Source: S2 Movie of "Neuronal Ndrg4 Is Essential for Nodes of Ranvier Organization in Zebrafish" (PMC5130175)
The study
The authors made zebrafish ndrg4 mutants with CRISPR/Cas9 (small deletions in exon 2 that give a premature stop codon) and, in parallel, used a morpholino knockdown. They ask what ndrg4 does in the developing peripheral nervous system, mainly along the posterior lateral line nerve.

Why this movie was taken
It is part of the basic description of the mutants' behaviour. Larvae carrying the ndrg4 mutation, 3 days after fertilisation, are filmed in a touch-evoked motility test; the text describes the tested mutants as homozygous, but which of the two alleles is shown is not stated. A separate movie shows wild-type larvae for comparison. This is a single-panel greyscale stereomicroscope view at room temperature, with no fluorescent marker. One larva is in view in the first frame and about a dozen in the last; the paper does not explain this change. Frame interval, total duration and scale are not given, and many frames in the file are repeats.

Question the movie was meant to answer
How, if at all, do ndrg4 mutant larvae move when they are touched?

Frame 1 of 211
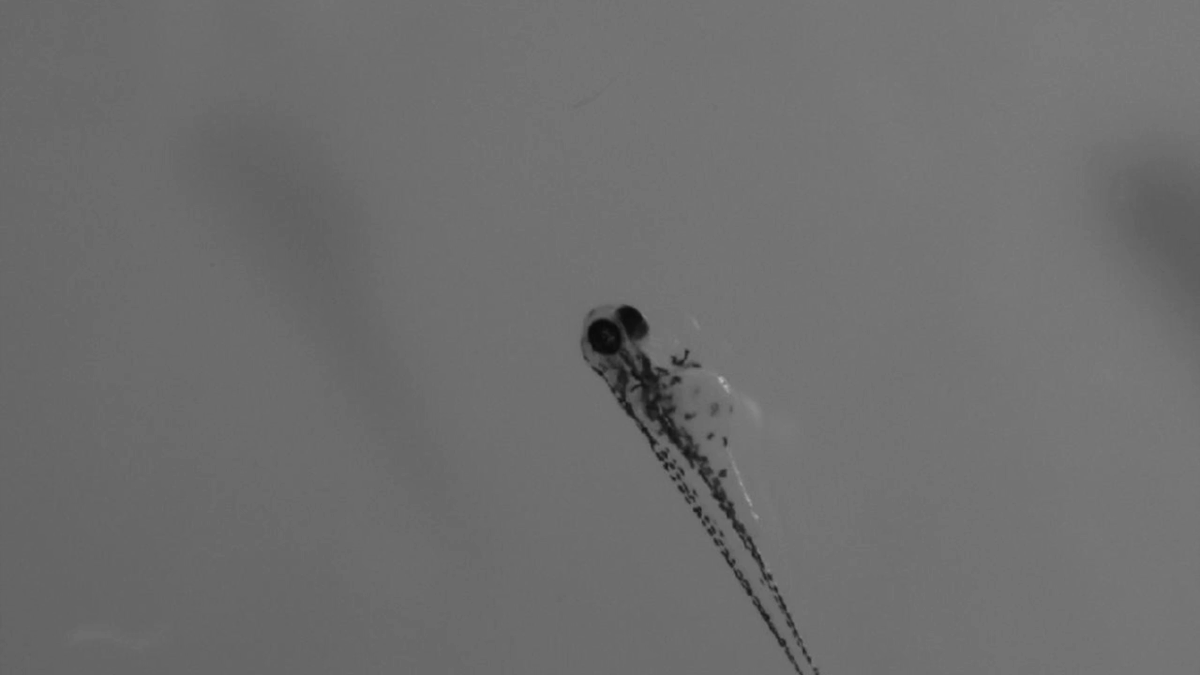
The larva carries a touch-evoked escape circuit that in wild-type zebrafish is already working by 3 days. Touch excites trigeminal endings in the head skin or Rohon-Beard endings in the trunk and tail. Head touch drives hindbrain reticulospinal neurons, including the Mauthner cells; trunk touch also reaches the hindbrain, but in younger embryos it can trigger the bend through spinal interneurons alone (PMC4904276). Motor neurons then contract the trunk muscle on one side within milliseconds, bending the body into a C, and alternating left-right contractions carry the fish away. The posterior lateral line nerve runs beside this pathway, carrying signals from hair cells that sense water movement, so a touch test does not isolate that nerve. The test asks whether loss of ndrg4 leaves the chain from skin to muscle able to produce movement.

Here the mutant is probably at rest: its trunk is straight, with no bend of an escape or swim stroke, and no touching probe can be made out. One still frame cannot tell quiet from unable to move. Development looks broadly on schedule, with densely pigmented eyes, melanophores lined up in stripes along an uncurved trunk, and yolk still filling the belly. The visible anatomy therefore gives no obvious mechanical reason for failing to swim, though the tail tip lies outside the view.

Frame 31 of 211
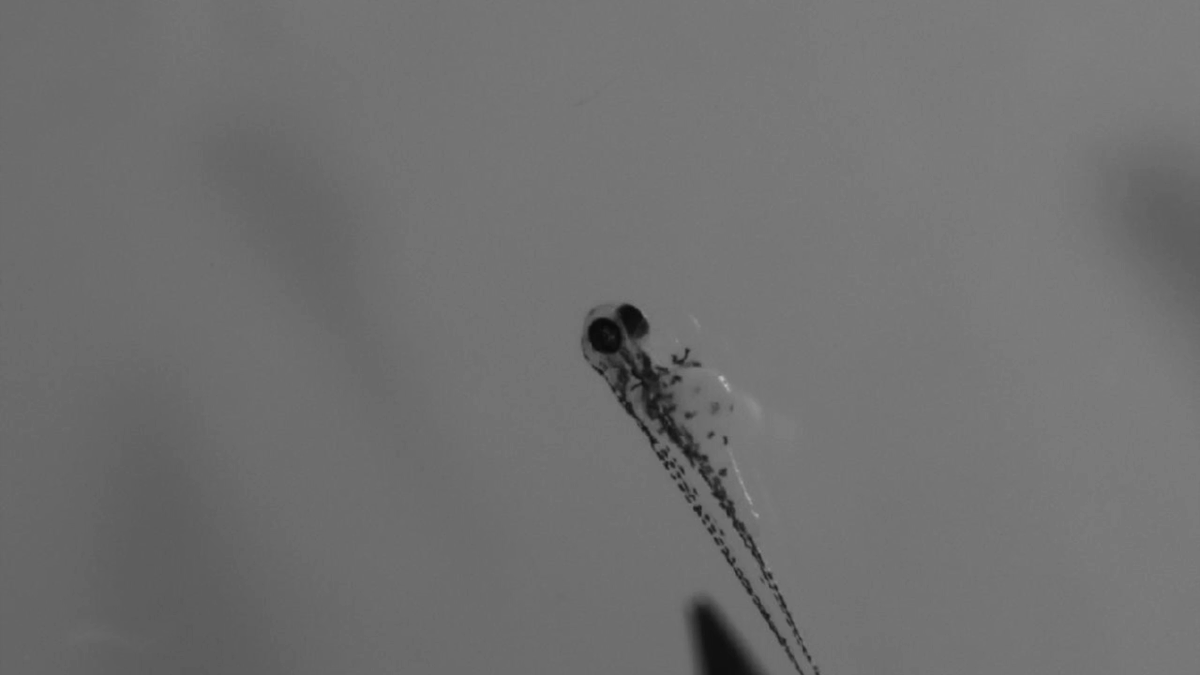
The mutant stays at rest while the stimulus arrives: a dark pointed probe has come in beside the tail by frame 21, and by frame 31 it has closed more than half of the remaining gap, from about a third to about a tenth of a body length from the dorsal side of the tail. The head, yolk and visible trunk nevertheless hold the same position and posture. This is not yet a failed escape. Water still separates the probe tip from the skin we can see, and the tip is still out of the focal plane of the fish, so the Rohon-Beard endings there have probably not been deformed enough to fire. Contact farther back, beyond the view, cannot be excluded.

The approaching probe must push some water, which could stir lateral line hair cells along the flank, but whatever signal they send does not trigger a visible bend. That says little about the nerve, since a gentle approach may be too weak a stimulus even in wild type, and the few distinct images do not show how fast the probe moves. The stillness does give a clean baseline: any bend after contact would stand out from spontaneous swimming. With the probe at the tail, trunk sensory neurons, rather than trigeminal ones, are likely to be tested first.

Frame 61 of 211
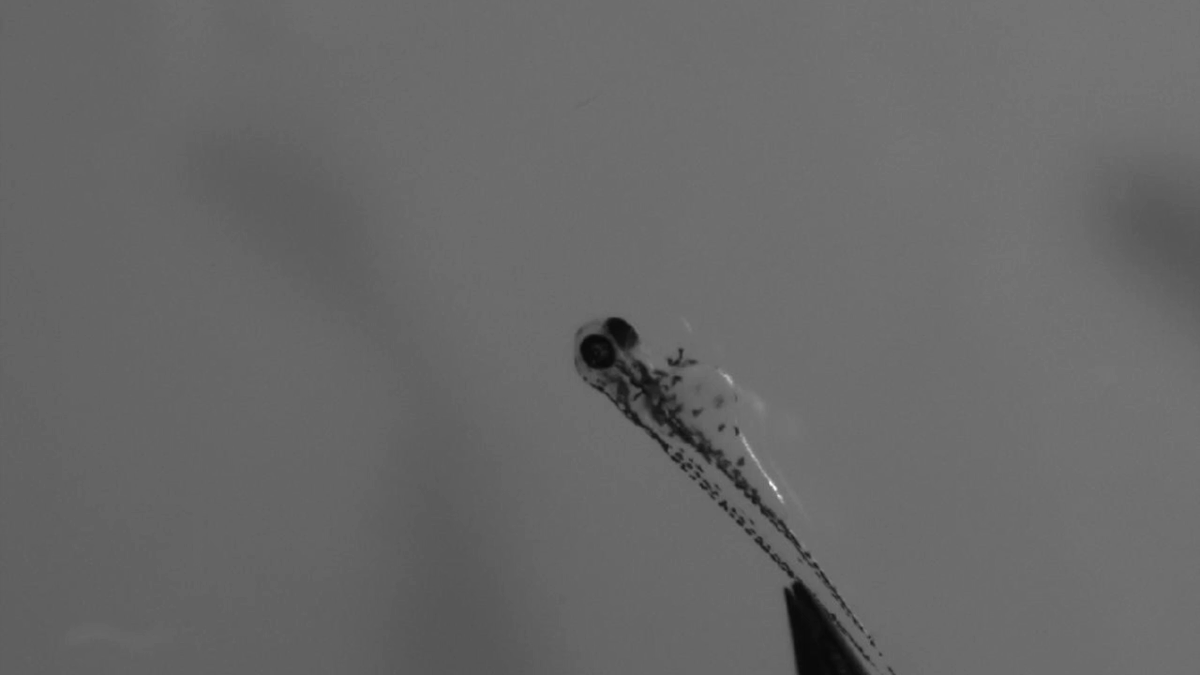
The mutant is now being touched, and so far it gives way instead of escaping. By frame 41 the probe, in the same focal plane as the fish, reaches the dorsal side of the tail. By frame 61 it has pushed the tail sideways while the whole larva pivots by about 11 degrees around its yolk region, the head swinging slightly the other way. The trunk stays nearly straight, and the turn grows in small steps as the probe shifts, so this looks like passive displacement, with no visible C-bend or swim stroke.

A push that moves the body should deform the skin endings of Rohon-Beard neurons, and of the dorsal root ganglion neurons that begin to take over by this age. In wild-type larvae, touch normally triggers a bend within tens of milliseconds. The silence could arise in sensory neurons, central circuit, motor output or muscle; this view cannot separate them. The speed and force of the push cannot be read from so few distinct images, and a gentle push is a weaker trigger than a flick, so repeated touches matter.

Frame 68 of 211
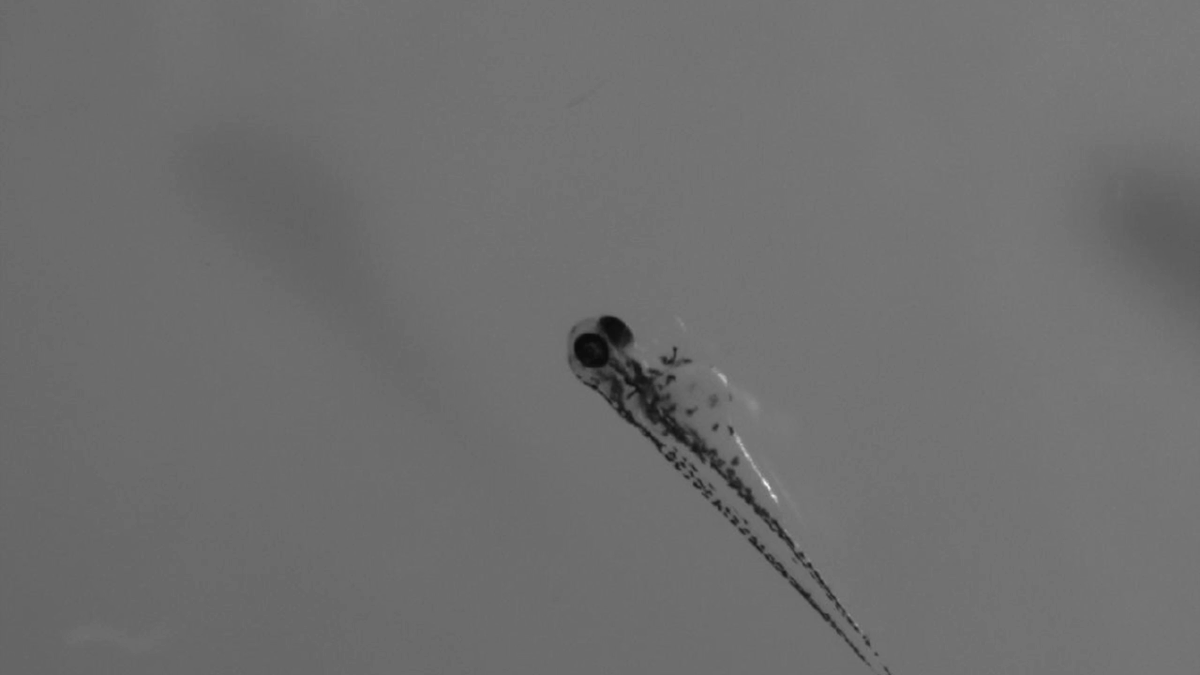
The mutant stays in place after the touch ends, so contact has not started an escape swim. The probe has left the view by frame 65. At that moment the whole larva sits slightly displaced headward, by a few percent of its length, and the tip of its tail comes into view. By frame 68 the head and yolk are almost back where they were at frame 61, the trunk is still straight, and the body keeps the new heading into which the probe had turned it.

A swim driven by alternating left-right contractions would normally carry a larva away, and displacement should remain even if the fast strokes fell between frames. The brief shift and recovery therefore fit drag by the withdrawing probe, or the water it stirs, better than propulsion. The small hook at the tail tip is probably the normal pigment of the tail end, because resting wild-type larvae of this age carry the same mark; it need not mean a bend or a local contraction.

No part of the visible trunk has been recruited into swimming. Where the response stops remains open, and one gentle touch is not yet proof of insensitivity.

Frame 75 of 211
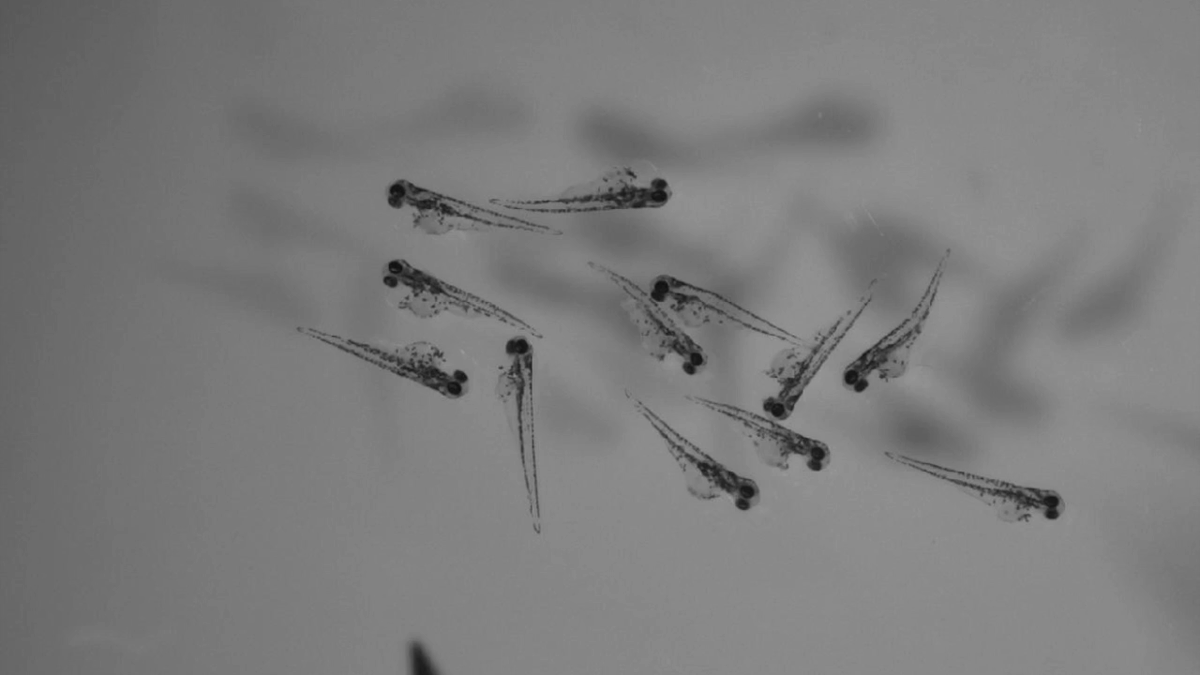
The test now moves from one mutant to a group. The view has switched to a lower magnification between these frames, so the larvae did not swim in, and the first fish cannot be followed into this scene. About twelve larvae, presumably of the same genotype, are probably at rest: no trunk shows a C-bend or the S-shape of a swim stroke, though one has a slightly curved tail. The probe tip is just entering, well away from the nearest fish, so their stillness is the state before touch and not yet a failed response.

Whole bodies are now visible, and the tails are full length and mostly straight, which argues against gross axial deformity as a barrier to swimming. Many lie tilted or on their sides; this alone is not a balance defect, since wild-type larvae at 3 days usually lack an inflated swim bladder and often rest this way. The group can show whether the weak response of the first larva is shared, and a fleeing fish would now stand out against its neighbours.

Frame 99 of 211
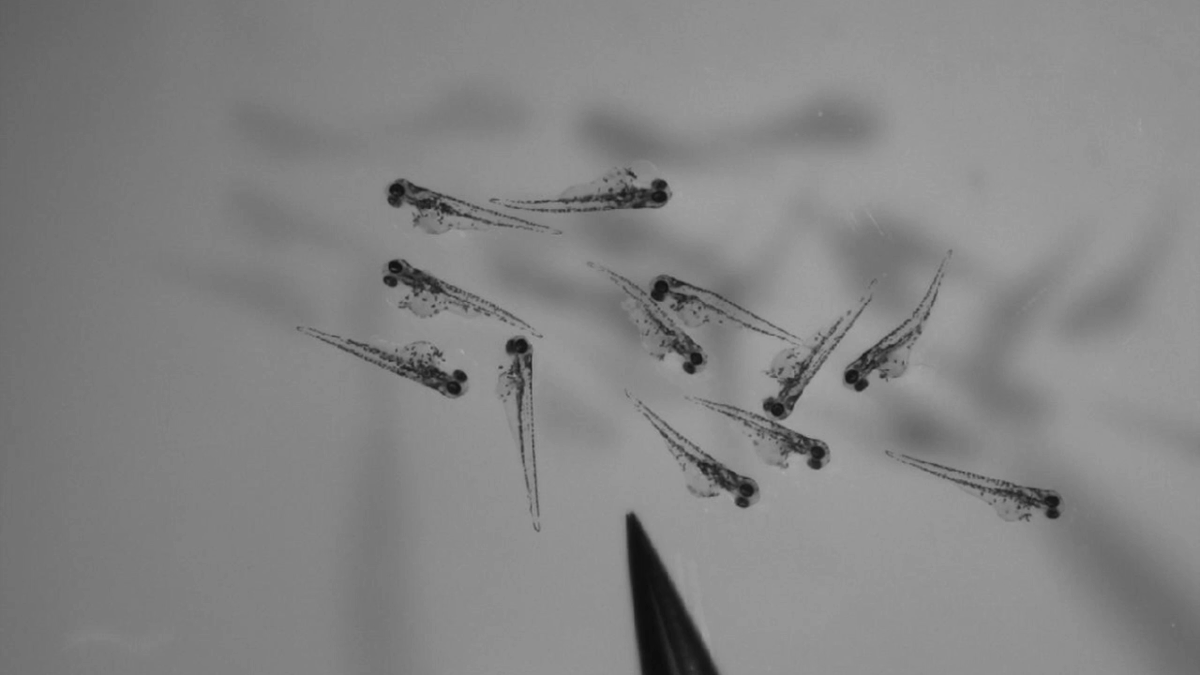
The whole group stays at rest as the probe moves in among them: through frame 99 every larva keeps its place and posture, with no C-bend, swim stroke or spontaneous swimming bout. By frame 87 the probe has passed behind the tail tip of one mutant, about a quarter of a body length away, and by frame 99 it stops between that tail and a neighbour's yolk. Water still separates it from both animals, so their skin sensory endings have probably not been pressed, and this is not yet a failed touch response.

The moving probe must stir the water, so hair cells in the lateral line and ear may have been stimulated, without visible motor output. That is weak evidence of a defect, because in wild type the responses to water flow, sound and looming objects are still maturing around 3 days, and larvae at this age often rest between brief bouts. In this interval only frames 81, 87 and 99 bring new images, so a short bout could also be missed. The decisive test is direct contact, with untouched neighbours as controls for water movement.

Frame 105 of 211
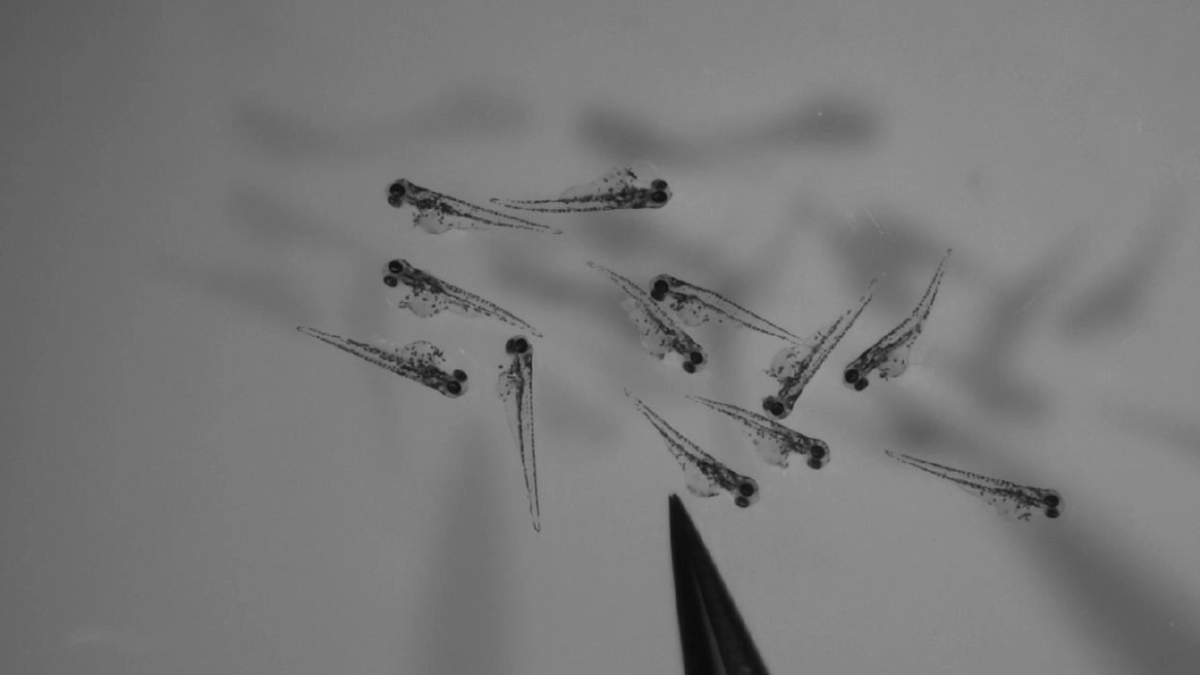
The mutants remain at rest as the probe closes in on one of them. Between frames 100 and 105 the tip moves away from the tail it had passed and comes up beside the yolk of another larva. That animal and its eleven neighbours keep the same position and posture, with no C-bend, swim stroke or drift. A sliver of water still seems to separate the tip from the yolk skin, so this is probably the last moment before contact and not yet a failed response.

The site matters because it differs from the tail of the first larva. In zebrafish generally, the skin over the yolk just behind the head lies near the border between trigeminal and Rohon-Beard territories, so a touch here could engage either set of endings. If this larva also gives way passively, a purely local loss of tail sensation would become less likely, although a shared central or muscle failure would remain possible.

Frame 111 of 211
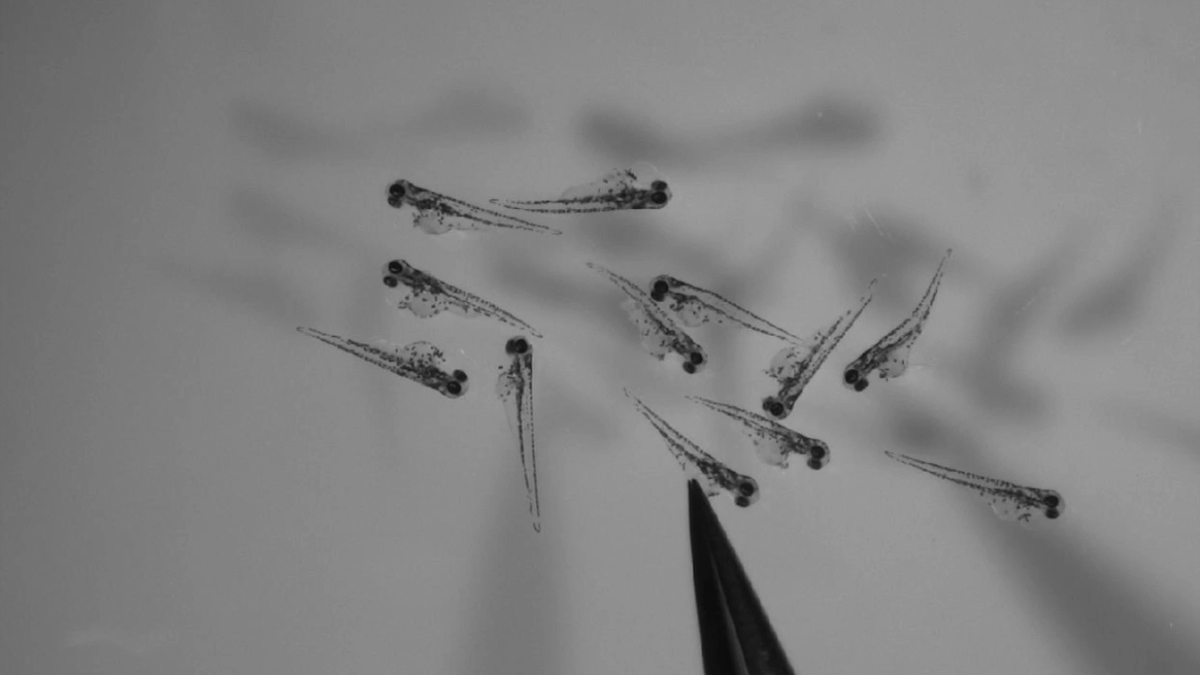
The second mutant is now probably being touched on the yolk, and it does not respond visibly. By frame 111 the probe tip has crossed the last gap of water and overlaps the rear part of the yolk, yet the head, trunk and tail tip hold the positions they had at frame 105, with no C-bend. The eleven neighbours are just as still.

This differs from the first larva, which was pushed round by the probe: here the body has not been displaced at all. Either the soft yolk is absorbing a light press, or the tip lies just above or below the animal and has not yet loaded its skin. A view from above cannot settle which. If contact is real, sensory endings in the yolk skin are being deformed without recruiting the trunk muscles, which would extend the weak response beyond the tail. A push that moves the fish would make the stimulus certain.

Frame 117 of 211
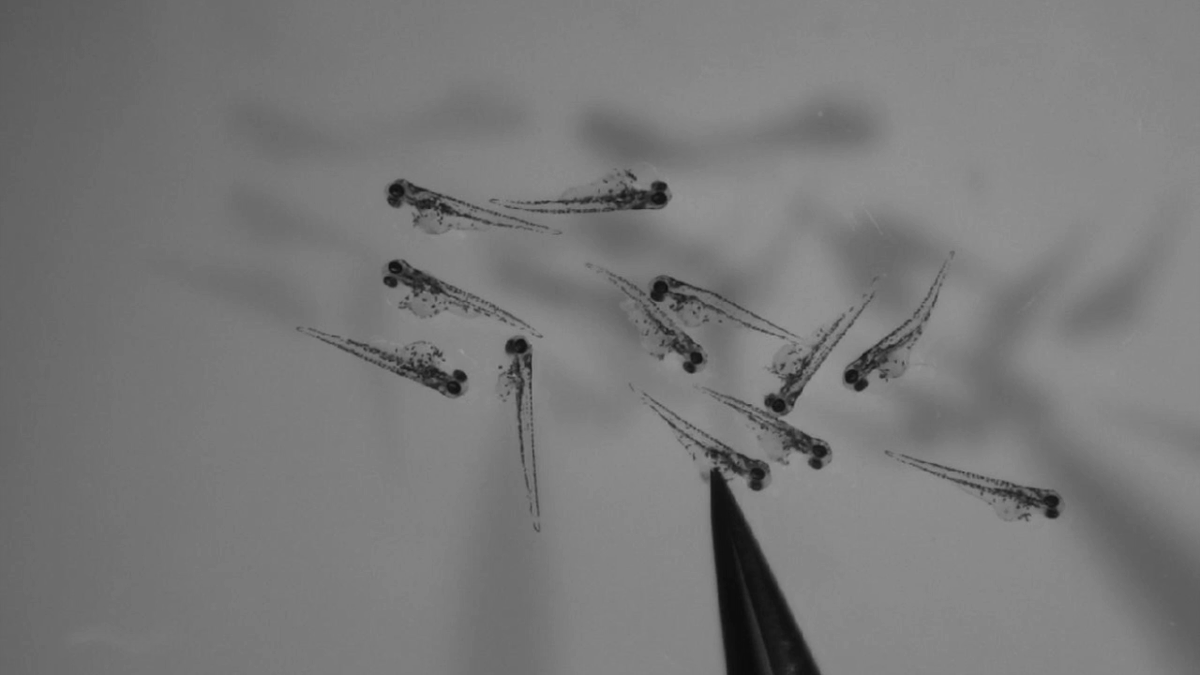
The second mutant is now being pushed through its yolk region, and it is carried along without a visible escape. By frame 117 the probe has moved farther into the fish, and the head has shifted sideways more than the tail while the trunk stays nearly straight. The larva thus turns slightly about its tail side, as expected of a body pushed near its front, and the tip is still against the yolk. This settles the doubt at frame 111: the skin is now loaded, so trigeminal or Rohon-Beard endings there should be deformed.

The adjacent larva swings its tail slightly while its head stays put, and two others shift by a hair. None bends, so displaced water or light contact probably moved them; distant larvae do not move. A very brief twitch could have been missed, but a swim should have carried the fish off the probe. Passive yielding at tail and yolk makes a purely local tail defect less likely, without separating sensory, central and muscle causes.

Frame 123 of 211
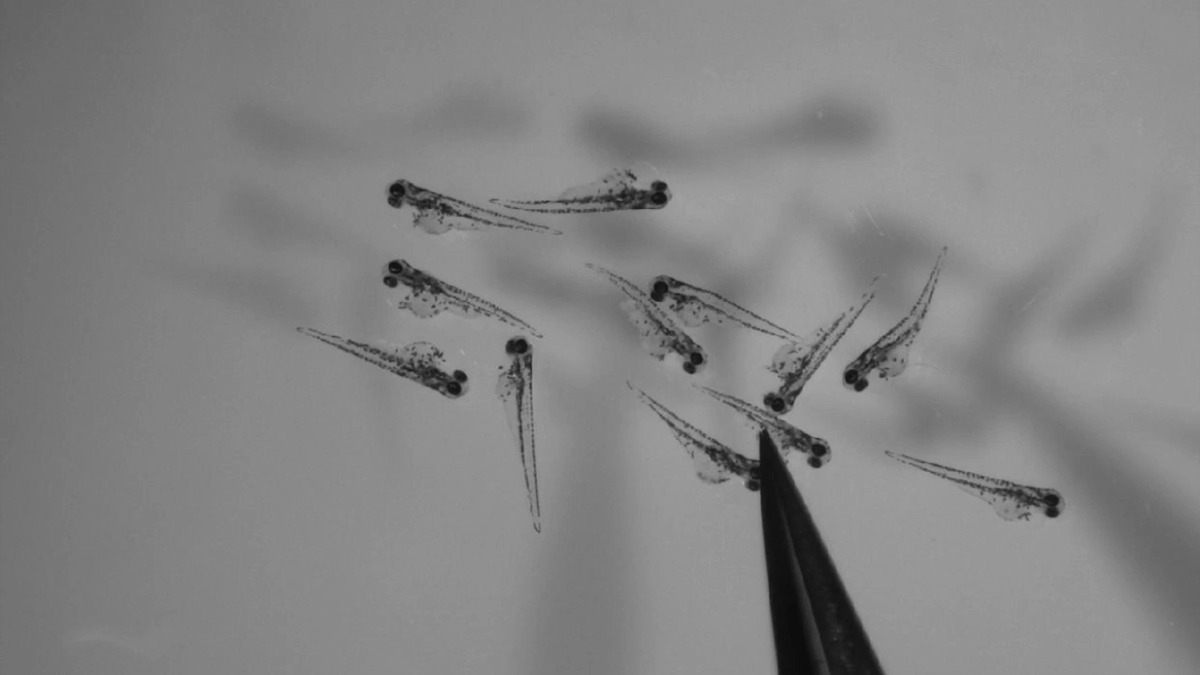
The second mutant still shows no escape after its yolk is released, and the probe has gone on to a third larva. At frame 123 the tip has left the yolk and overlaps the yolk region of the adjacent fish, while the shaft covers the front of the second animal's head. The freed yolk is rounded again, as expected of a soft, elastic sac. The second larva has stayed almost exactly where the push left it, with its trunk nearly straight; a swim would probably have taken it away from the probe, and it has not drifted back either.

If the probe is touching the head, trigeminal endings are now loaded too, but it may only pass above. The third larva has barely moved, so contact there is equally unproven. A more distant larva swings its tail slightly around a fixed head, from stirred water or a weak contraction.

Frames 117 to 122 repeat one image, so they do not demonstrate prolonged tolerance of touch, and a brief twitch before frame 123 could be missed.

